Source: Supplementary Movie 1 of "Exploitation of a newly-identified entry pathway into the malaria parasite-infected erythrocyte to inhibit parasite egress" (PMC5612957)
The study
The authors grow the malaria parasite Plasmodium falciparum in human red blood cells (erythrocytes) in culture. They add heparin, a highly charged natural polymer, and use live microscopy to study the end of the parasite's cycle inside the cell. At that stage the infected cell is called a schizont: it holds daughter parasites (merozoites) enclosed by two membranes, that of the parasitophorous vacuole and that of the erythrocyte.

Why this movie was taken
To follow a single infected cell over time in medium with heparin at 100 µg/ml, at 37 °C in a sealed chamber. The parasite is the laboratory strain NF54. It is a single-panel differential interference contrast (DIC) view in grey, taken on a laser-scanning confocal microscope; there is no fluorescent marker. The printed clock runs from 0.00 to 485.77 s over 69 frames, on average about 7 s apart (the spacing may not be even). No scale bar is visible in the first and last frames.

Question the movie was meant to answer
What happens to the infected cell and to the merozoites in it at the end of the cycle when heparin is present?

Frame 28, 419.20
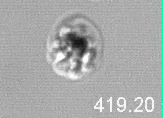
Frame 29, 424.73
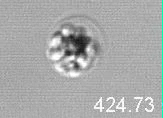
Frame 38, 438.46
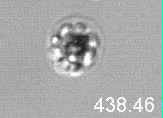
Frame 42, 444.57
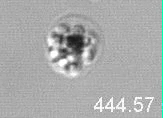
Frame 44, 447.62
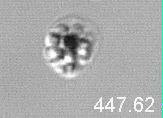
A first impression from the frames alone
The leaky host cell holds separated merozoites for over a minute without dispersal. Seen: the erythrocyte edge loses contrast between 403.67 and 419.20 s and the merozoites become distinct, but none lies free at 485.77 s. The enclosed stage therefore lasts at least 66.6 s. Known: in ordinary egress, host membrane breakage usually follows permeabilisation by seconds, and the protease inhibitor E64 can hold merozoites in a leaky cell. Inference: the system passes the permeability step but stalls before opening or dispersal. A leaky membrane could also give heparin access to merozoite surfaces while they are still packed, so it might act inside the envelope. One cell and an early end leave cause and permanence open.

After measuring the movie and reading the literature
Heparin-trapped malaria parasites separate but stay inside cell
In heparin, one malaria-infected red cell suddenly loses contrast and the daughter parasites inside become distinct and mobile, yet none has left it 61 to 82 seconds later when filming stops, which is what the authors themselves show and call aborted exit.

At the end of its cycle the malaria parasite must break two envelopes, its own vacuole and the red cell. This movie follows one infected cell in heparin to that point. What it cannot show comes first: there is no untreated cell, no leak dye and no outcome, so neither an abnormal delay nor its cause can be tested in it.

What is seen, in 1 of 1 cells: for about 400 s the cell drifts and shrinks slightly. Between 403.68 and 419.20 s its edge abruptly fades, and by 424.73 s the parasites stand apart. Rim contrast falls from 40 to 18 grey levels and outline area from 3456 to 2639 px on a steady background. The contents then rearrange: successive views 15.5 s apart had correlated at 0.97-1.00, but views about 15 s apart now correlate at 0.63-0.83, and allowing rotation does not remove the difference. Nothing leaves: the 95% radius stays near 26-29 px, while the same measure jumps from 23 to 39 px when Movie 2's cell bursts. A weak outer rim lasts at upper right; the far side could be open. The first reader's observation is right, with a lower bound of 61-82 s depending on the starting frame.

Other evidence is mixed. In Movie 2, also in heparin but at 20 ug/ml, a cell loses contrast, admits labelled heparin at its rim within seconds, and bursts 22-27 s after the contrast change. It supports entry before opening but not holding, and it shows neither measurable shrinkage nor increased rearrangement. Published untreated intervals run from seconds after calcium entry to about 446 s after vacuole rupture in inhibitor-released cells, so 66 s alone proves no stall.

The causal case rests on the paper's counts: clusters increase over control, vacuoles are broken, red cells are leaky but mostly closed, and an enclosed cluster carries heparin on parasites and membrane. The contrast drop as a sign of vacuole rupture, coinciding with leakage, is supported by work under E64.

The finding is not new. Figure 2A prints this cell as 'aborted parasite egress', and heparin acting from within is the paper's main claim. Similar trapping in leaky cells follows loss of SERA6 or MSA180. Only one truncated holding time is unreported in what I read, and it is too little to matter.

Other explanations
1. Ordinary interval, recording stopped before bursting (about 20% for this cell). For: no outcome is filmed; 446 +/- 25 s from vacuole rupture to exit without heparin, n = 74, after release from PKG inhibitor (PMC13183284); control cultures also hold some clusters (Fig 1D); Movie 2 in heparin does burst. Against: that interval is from another marker and preparation; calcium entry by poration precedes exit by only 0.98-10.63 s (PMC3564835); clusters accumulate with heparin.
2. Focus or display change (under 3%). For: the event falls in the 15.5 s gap just before the imaging rate changes. Against: steady background, lasting rearrangement not explained by rotation, lasting smaller outline.
3. Erythrocyte already open on an unseen side (about 20%; it overlaps with the main explanation and with rival 1). For: rim seen only at upper right and fading; 25.2% of labelled clusters open. Against: nothing emerges.
4. Light damage (under 3%; not directly testable). Against: contents still rearrange to the end, and clusters form in counted cultures with matched controls.

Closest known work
Nearest: PMC5612957 (source, opened): same cell, same conclusion; no interval distribution found.
PMC5500368 (SERA5, passages opened): contrast loss with mobile trapped parasites, coincident with phalloidin entry under E64; differs in inhibitor.
PMC8167364 (SERA6/MSA180, passages opened): vacuole rupture and poration without erythrocyte rupture, from gene loss or compounds; no heparin.
PMC3564835 (passages opened): poration 0.98-10.63 s before exit; pre-exit shape change 6.8 +/- 0.6 min in untreated cells.
PMC13183284 (passages opened): vacuole rupture to exit 446 +/- 25 s without heparin after inhibitor release.
PMC3117855 (not opened, abstract only): E64d prevents rupture.
Left as new: only the lower bound of 61-82 s for one cell.

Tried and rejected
Focus or display artefact and whole-cell rotation: rejected. Undetected release, validated on the Movie 2 burst: none; small extra objects in frames 30-59 lie on the faint rim. Outer-radius threshold at upper right: unreliable after about frame 45 as the rim falls below threshold; replaced by averaged profiles. The 66.6 s as proof of a stall: rejected, published untreated intervals differ widely. Earlier idea that Movie 2 repeats the transition in all measures: dropped, because shrinkage and increased rearrangement are not measurable there. The a check green box in Movie 2 was offset by about 4 px; re-measured with the right offset.

